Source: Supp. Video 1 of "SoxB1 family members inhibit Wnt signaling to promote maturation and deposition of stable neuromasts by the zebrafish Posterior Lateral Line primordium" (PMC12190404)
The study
The authors examine what the SoxB1 transcription factors Sox1a, Sox2 and Sox3 do in the posterior lateral line primordium, a group of about 140 cells that migrates under the skin from near the ear to the tail tip and deposits sensory organs called neuromasts.

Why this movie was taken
It compares living embryos injected with control morpholino (top) or sox2 MO1 plus sox3 morpholino (bottom), meant to reduce Sox2 and Sox3. The signal is a cell membrane label, probably cldnb:lyn-EGFP (line not stated for this video); warm colours mean higher intensity, not a signalling reporter. Spinning disk confocal projections, 20x objective, every 5 min from about 24 to 42 hpf; clock in h:min. The stage was moved by hand and images were stitched, so panels shift position. No scale bar seen.

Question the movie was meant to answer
Do primordium migration and neuromast deposition differ between the two embryos, and if so how?

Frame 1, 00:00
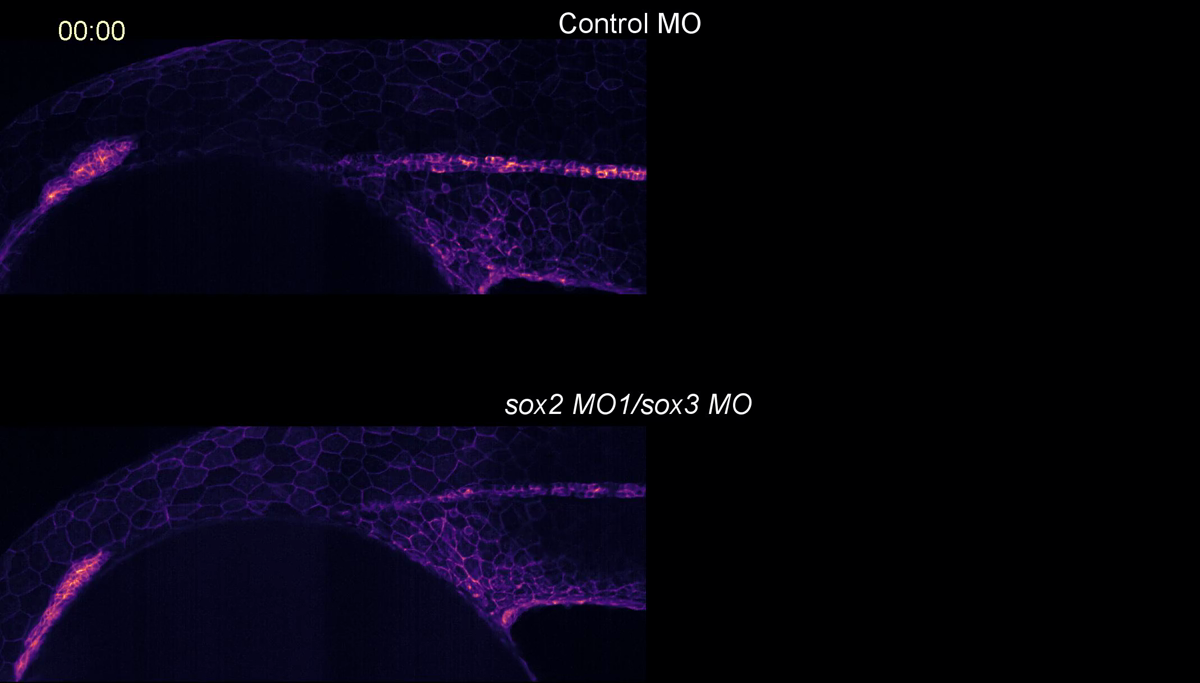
The posterior lateral line primordium is a cohesive epithelial group that migrates tailward under the skin, building sensory organs as it goes. From other work, its cells follow a stripe of the chemokine Cxcl12a along the flank: leading cells sense it through Cxcr4b, while trailing cells remove it through Ackr3b (Cxcr7b), so the group maintains its own gradient. Wnt signalling keeps the leading cells proliferative and mesenchyme-like, and FGF from that zone drives trailing cells to constrict apically into rosettes, which slow, detach and become neuromasts. Reducing Sox2 and Sox3 tests whether these SoxB1 factors help coordinate migration with deposition.

At the start, both embryos have a compact, strongly membrane-labelled primordium over the yolk, with its leading tip pointing tailward and no neuromast yet deposited in view. Its dense membranes stand out against the broad polygonal skin cells. The morphant's primordium looks slimmer and sits slightly nearer the head, but embryo staging, mounting and yolk curvature could explain that, so it is not yet a phenotype. The labelled band farther along the trunk is probably the pronephric tubule, which expresses claudin b, rather than lateral line. The flank ahead is still uncolonised, so speed and deposition can be compared from here.

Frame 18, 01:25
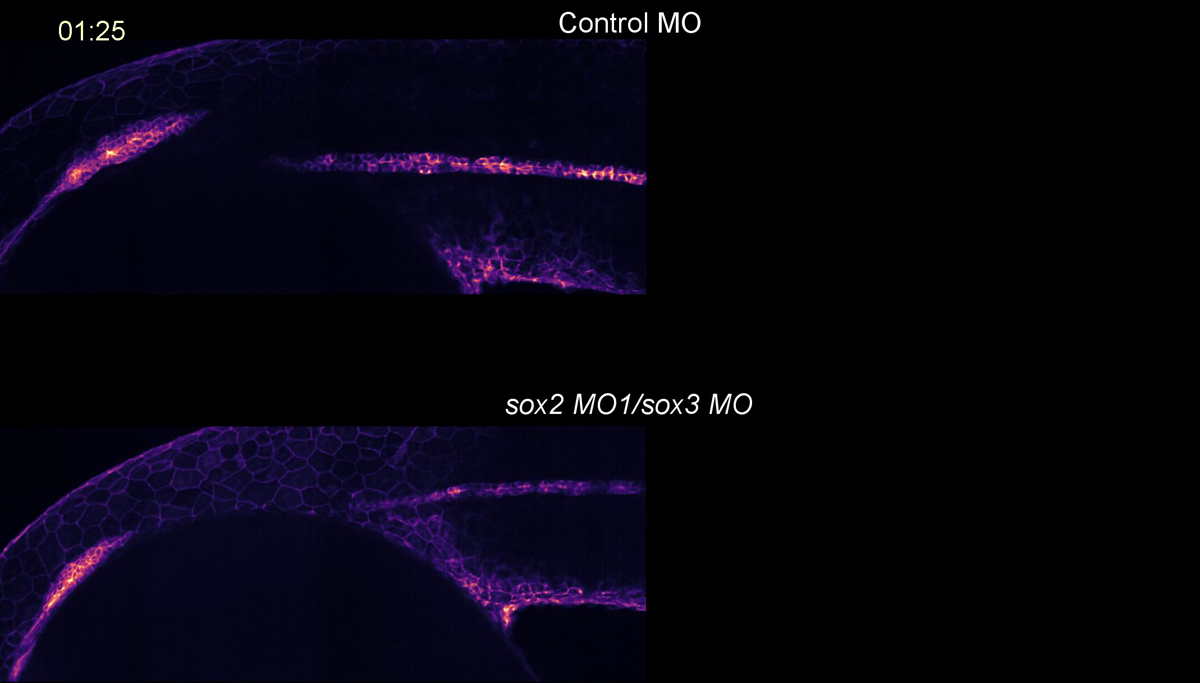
Both primordia are migrating tailward as cohesive groups, but the control group is moving faster. Measured against fixed trunk landmarks, its leading tip advances a little over twice as far as the morphant's along the flank. The control tip advances steadily and narrows to a point, the form expected of leading cells crawling along the chemokine stripe while cell-cell adhesion pulls the followers along.

The morphant primordium is slower but not stalled, and its tip still points tailward, so guidance and cohesion persist. Reduced Sox2/Sox3 might weaken the leading cells' drive or the group's chemokine-receptor balance. Slower development, or curvature hiding part of the path over the yolk, could also explain the lag in this single pair.

A thin labelled strand now trails behind each dense body, probably trailing or future interneuromast cells. Neither embryo has clearly deposited a neuromast. The control group also looks longer, although a shift in imaging depth, suggested by its fading skin outlines, may contribute.

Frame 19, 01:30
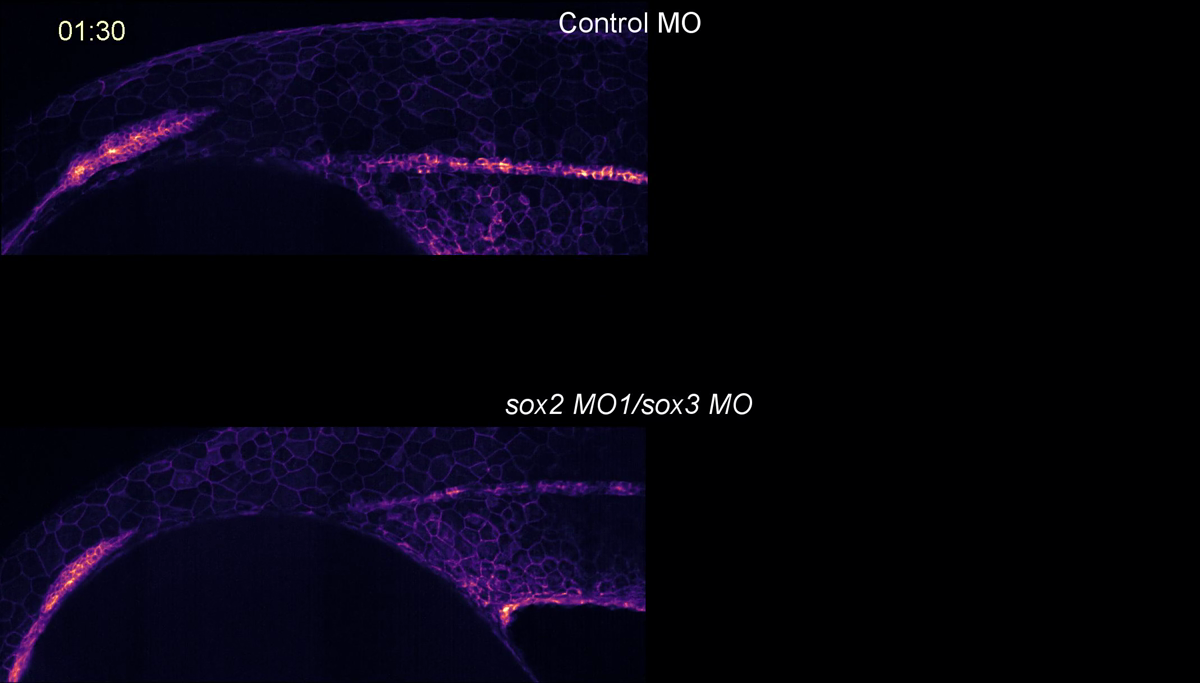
Both primordia keep their shape, cohesion and tailward direction over these five minutes, with no neuromast deposited. Against the probable pronephric tubule, which barely moves, each leading tip ends only slightly farther tailward. That fits slow crawling by the leading cells, but refocusing could reveal more of a thin tip, so this interval says nothing about whether the control is still faster.

The skin did not suddenly form new junctions: polygonal epidermal outlines return together across the control flank, and more appear over the morphant trunk, because the imaged depth changed. The control primordium stays long and tapered with its overlying skin back in view, so the earlier concern that depth explained its length is weaker. The morphant group still looks shorter and narrower, with a labelled strand behind it. This could reflect fewer cells after Sox2/Sox3 reduction, but yolk curvature or embryo-to-embryo variation remains possible.

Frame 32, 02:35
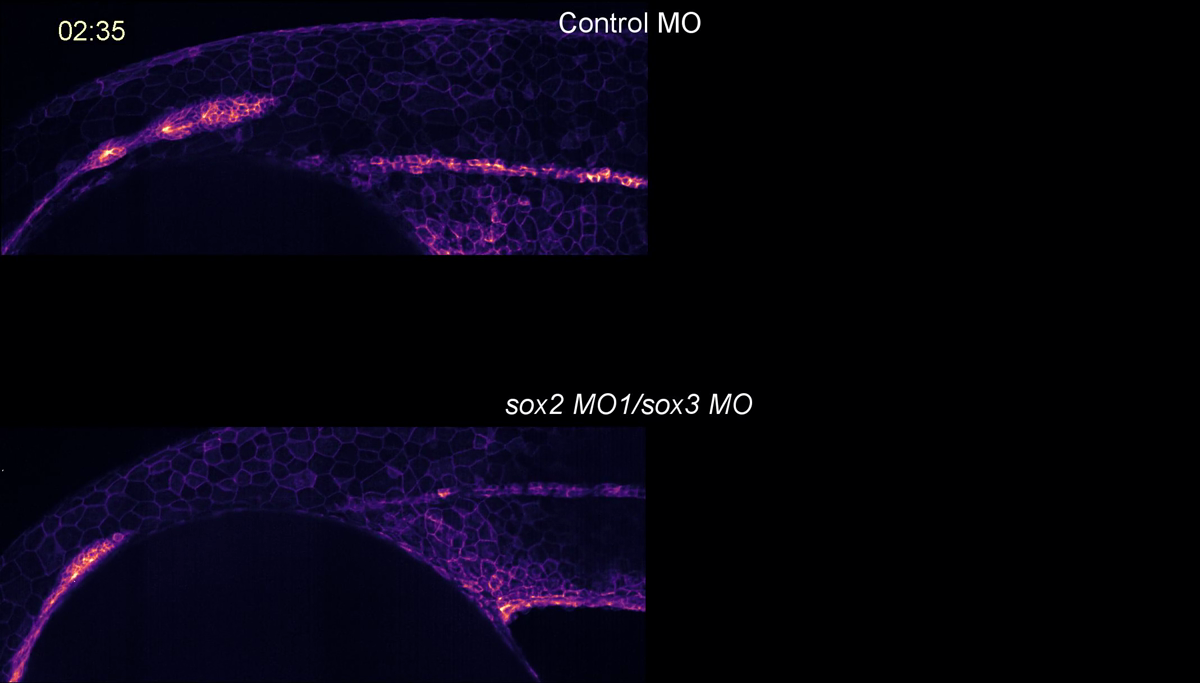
The control primordium has begun depositing what is probably its first neuromast. A trailing cluster around a bright membrane focus separates from the main body by a narrowing neck. The cluster keeps creeping tailward at a steady pace, a little over a third of the leading tip's, with no sign of braking yet, so the difference in speed stretches the cells between them into a thin bridge, probably future interneuromast cells. The focus fits a rosette, where apical constriction packs membranes together. A second focus at the rear of the remaining body may be the next one. In other work, trailing cells are deposited as they lose their capacity to migrate (PMC12190344).

The morphant primordium makes almost no net tailward progress, so "slower but not stalled" does not hold for this interval. Its rear thins into a longer strand and the dense part shortens without releasing a distinct cluster. Reduced Sox2/Sox3 may impair leader drive or rosette maturation, but delayed development, or a thin tip lost from the imaged depth, remains possible.

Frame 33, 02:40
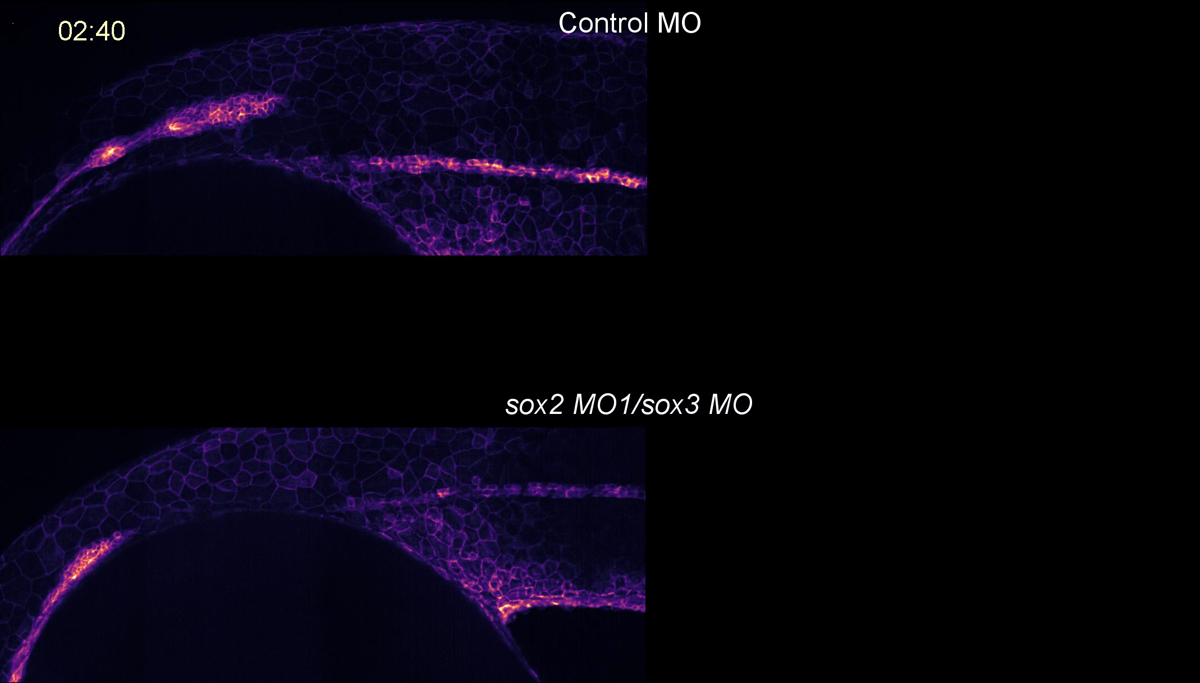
The control primordium is still pulling away from its probable first neuromast. Against the stationary pronephric tubule, the trailing cluster barely creeps while the leading tip and the rear focus of the main body advance by similar small steps, so the neck between them lengthens. The body therefore moves as a unit, and the stretch falls on the bridge cells, which remain connected. Membranes in the cluster now radiate from one bright centre, supporting the rosette reading, although a slight depth change, which also brings up cells along the yolk margin, may sharpen that pattern. The rear focus still travels with the migrating group, so this probable next rosette has not been deposited.

The morphant's dense body stays essentially in place, with a thin strand behind it and no separate cluster. Its faint tip reaches slightly farther tailward, which could be leader-cell protrusion or refocusing. Five minutes is too short to tell a stall from very slow migration.

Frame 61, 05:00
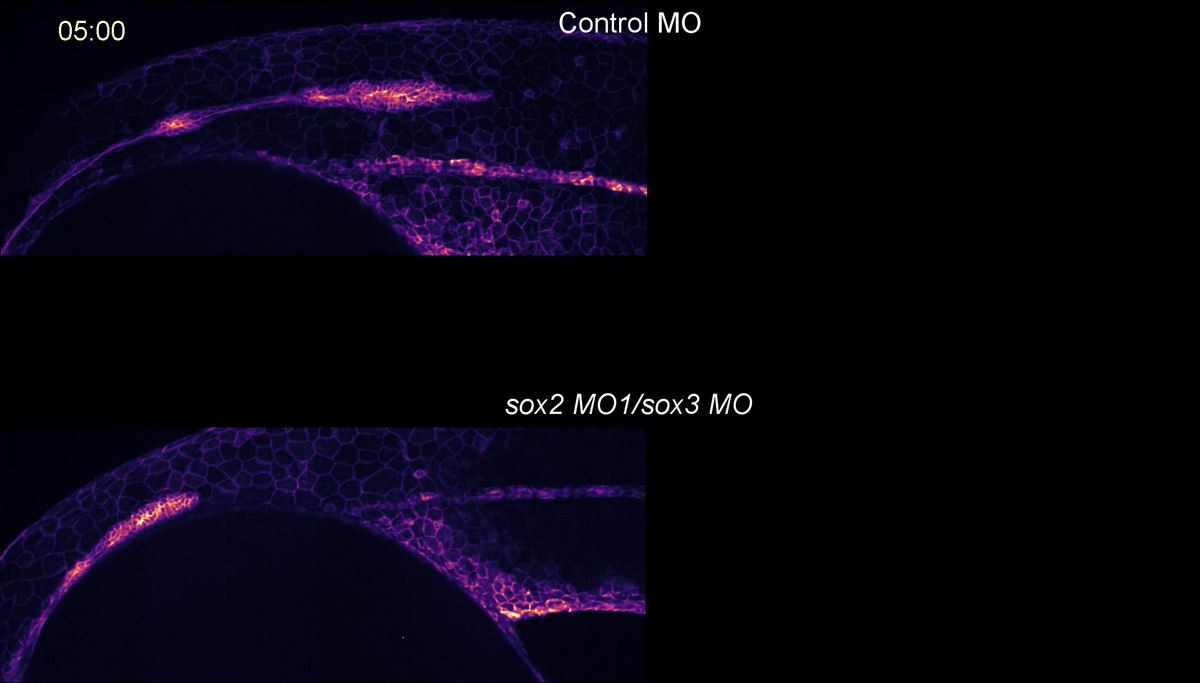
The control primordium keeps migrating tailward at a fairly steady pace and is leaving its probable first neuromast behind. That cluster stays compact around one bright centre, fitting a maintained rosette. It still creeps at about a third of the leading tip's speed, so deposition here is a gradual separation rather than a stop. The linking cells are drawn into a thin chain as the gap to the rear focus roughly doubles. The rear focus now lags the tip, moving at about three quarters of its speed, with a slight waist in front of it, so the probable second neuromast is beginning to separate.

The morphant primordium has resumed migrating, front first, so its earlier lack of progress was not a permanent stall. Its leading tip starts to extend soon after 02:40 and draws the group out long and thin, while the dense body stays put until about 03:45 and then follows. The tip slows again after about 04:25, and the body regains a compact shape. Probably leader drive returned before the followers could respond. Over the whole interval the tip covers a little under half of the control's distance. By 05:00 a small trailing focus sits behind a narrowing, near where the dense body was at 02:40: perhaps a first neuromast, or just bunched trailing cells. Some capacity to separate probably remains after Sox2/Sox3 reduction, but slow development could produce the same delay.

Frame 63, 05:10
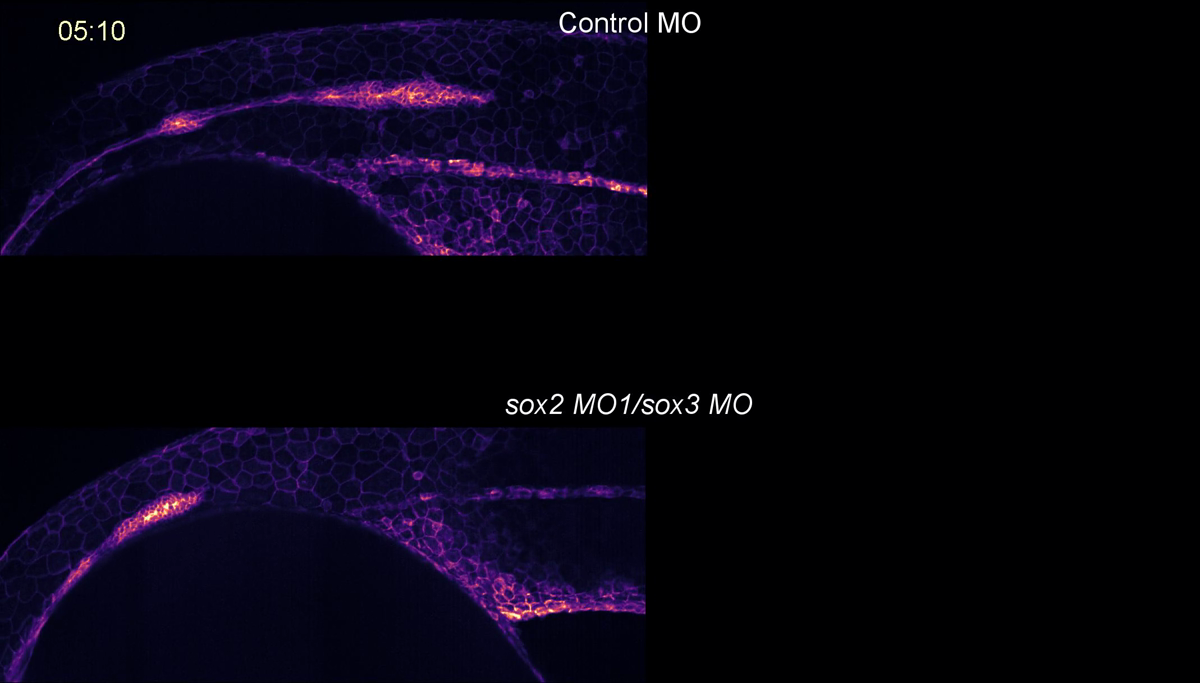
The control primordium's followers are catching up with its leading edge. Against the unmoved pronephric tubule, the rear focus and dense middle shift tailward while the thin tip barely advances and becomes blunter. Probably a leading protrusion paused or shortened while the followers kept crawling. The rear focus therefore does not fall further behind, and the waist in front of it is less distinct, so the 05:00 suggestion that a second neuromast is starting to separate was premature. The probable first neuromast creeps only slightly, so the thin chain of linking cells lengthens a little more.

The morphant's dense body continues its slow tailward migration, with tip and rear both edging forward. The small trailing focus moves less, widening the weakly labelled gap between them, which favours real separation over bunching within one group. It is now fainter and elongated, without a clear rosette centre, so it could be a poorly organised cluster or simply linking cells. Ten minutes is too short to revise the speed comparison.

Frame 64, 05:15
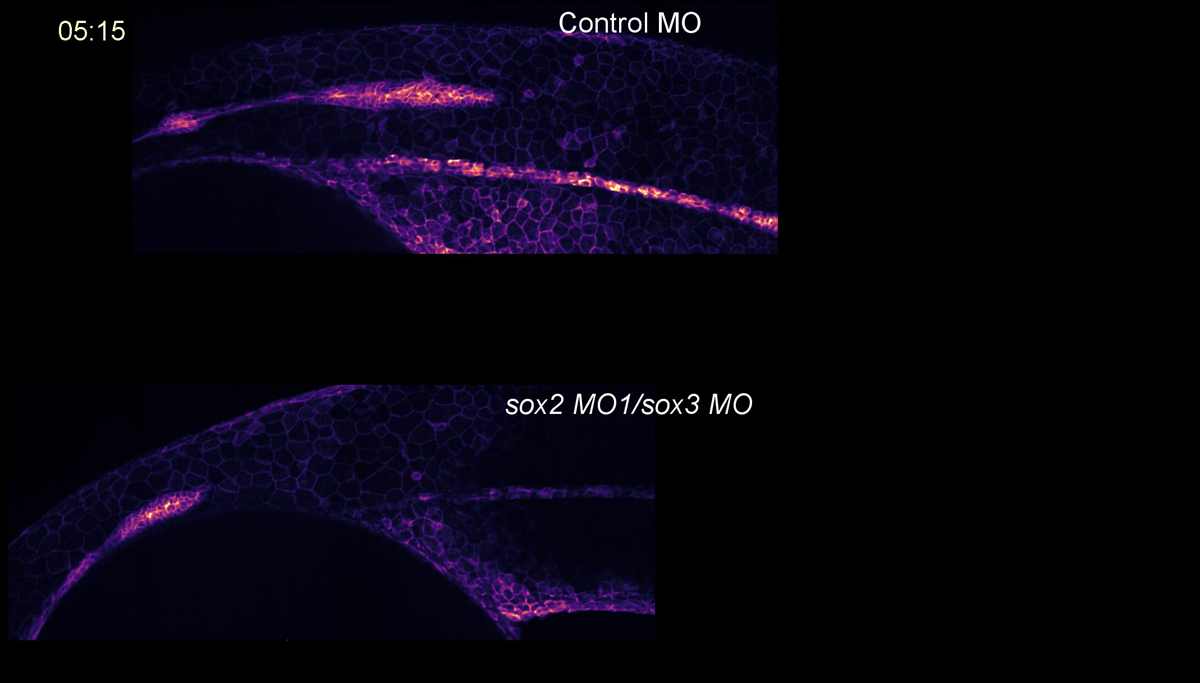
The control primordium keeps creeping tailward as one unit: against unmoved skin cells and the pronephric tubule, its tip and dense middle edge forward while the probable first neuromast stays almost in place. The tip tapers to a faint point again, so its earlier blunting was probably a brief pause in leader protrusion. The body still has no distinct waist, and no second neuromast is separating.

The morphant primordium also moves very slightly and stays compact. The small focus behind it is dimmer, but the strand around it dims in step, so the changed field or depth over the curved yolk probably explains most of that. The focus has not moved and still stands out from the weakly labelled gaps on either side, so the 05:10 case for real separation holds. It has no clear rosette centre, so these trailing cells may be left behind without being organised into a neuromast.

The newly visible flank in the control was brought in by stage movement, not growth. It shows the tubule continuing tailward and no lateral line cells ahead of the leading tip, so this route is still uncolonised.

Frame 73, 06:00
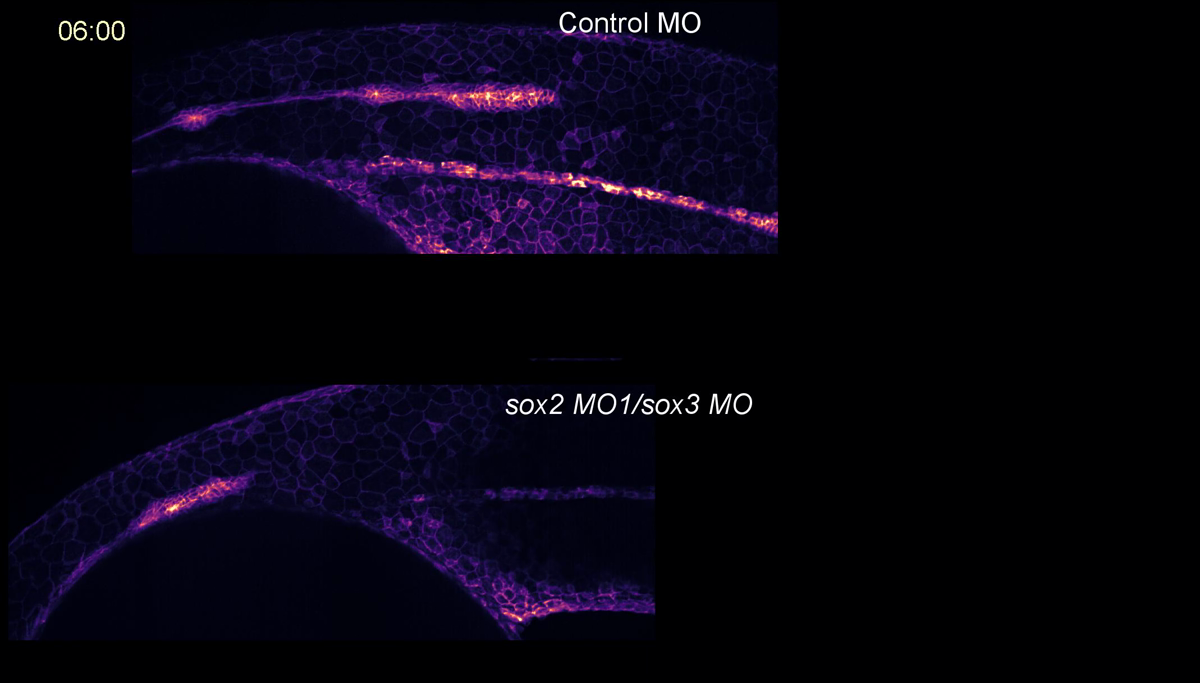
The control primordium is now starting to separate a second cluster. Its rear focus sharpens into a compact, rosette-like spot and advances at about 60% of the leading tip's speed, so a waist opens from about 05:40 and lengthens steadily. This time the lag persists, unlike the ambiguous waist at 05:00. The cluster is still moving and attached, so deposition has begun but is not complete. Trailing cells are probably losing chemokine-driven traction while leaders keep pulling. The probable first neuromast creeps at only about a quarter of the tip's pace, and its linking cells stretch further.

The morphant primordium has sped up: its tip covers roughly three quarters of the control's distance, against a little under half before 05:00. Its rear and brightest region advance less, so the body elongates into a slimmer wedge rather than releasing a cluster. Leader motility is therefore substantial despite the morpholinos, while its lag in deposition persists. The small focus seen at 05:00 stays where it was as the body moves off, and fades toward the brightness of the strand. Its cells have therefore been left behind but show no rosette centre, which suggests poor organisation rather than failure to detach, though delayed development or yolk curvature could still contribute.

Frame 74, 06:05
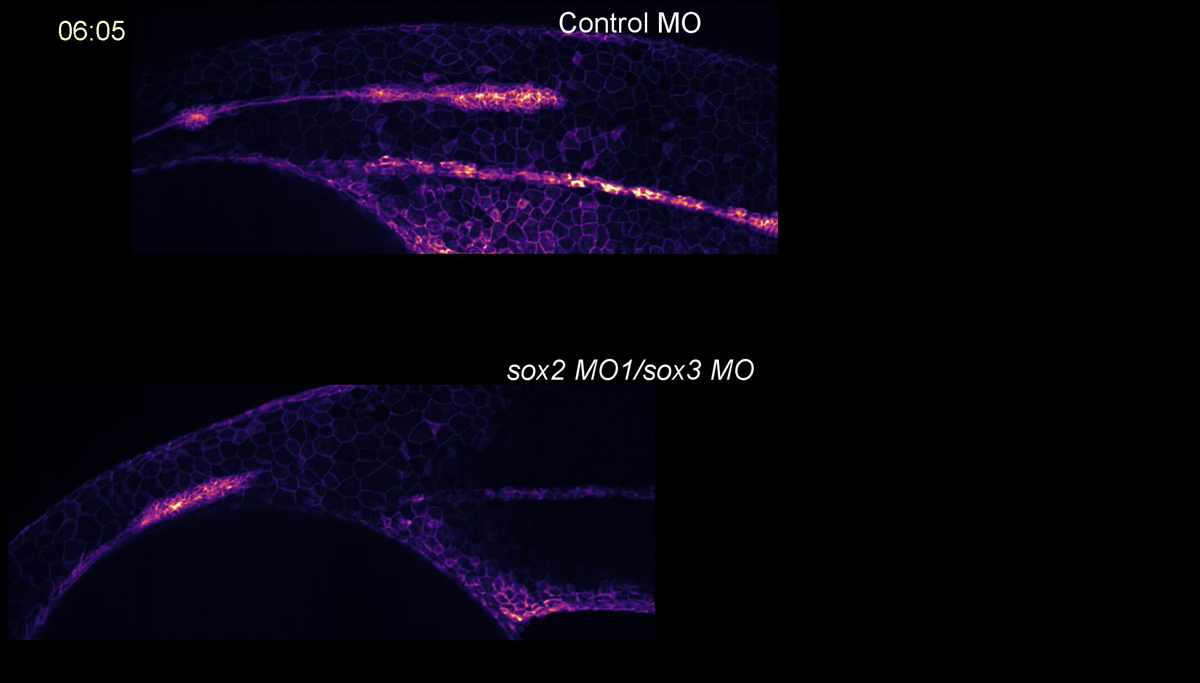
The control primordium takes another small step tailward, with its dense body and blunt leading tip moving together against nearly stationary skin cells and pronephric tubule. The second cluster follows by slightly less and stays joined through the waist, so its separation continues but is not complete. Its bright centre looks broader and less sharp than at 06:00. That could be cells rearranging as the cluster is stretched, or a small change in focus; one frame is not evidence that the rosette is loosening. The probable first neuromast barely moves relative to the skin.

The morphant primordium also edges tailward, its rear and brightest region moving about as far as its faint tip. It therefore translates as a unit over this step rather than elongating further, and no cluster separates. Cohesion and directed movement persist despite the morpholinos, but five minutes is too short to say whether its recent faster pace is holding.

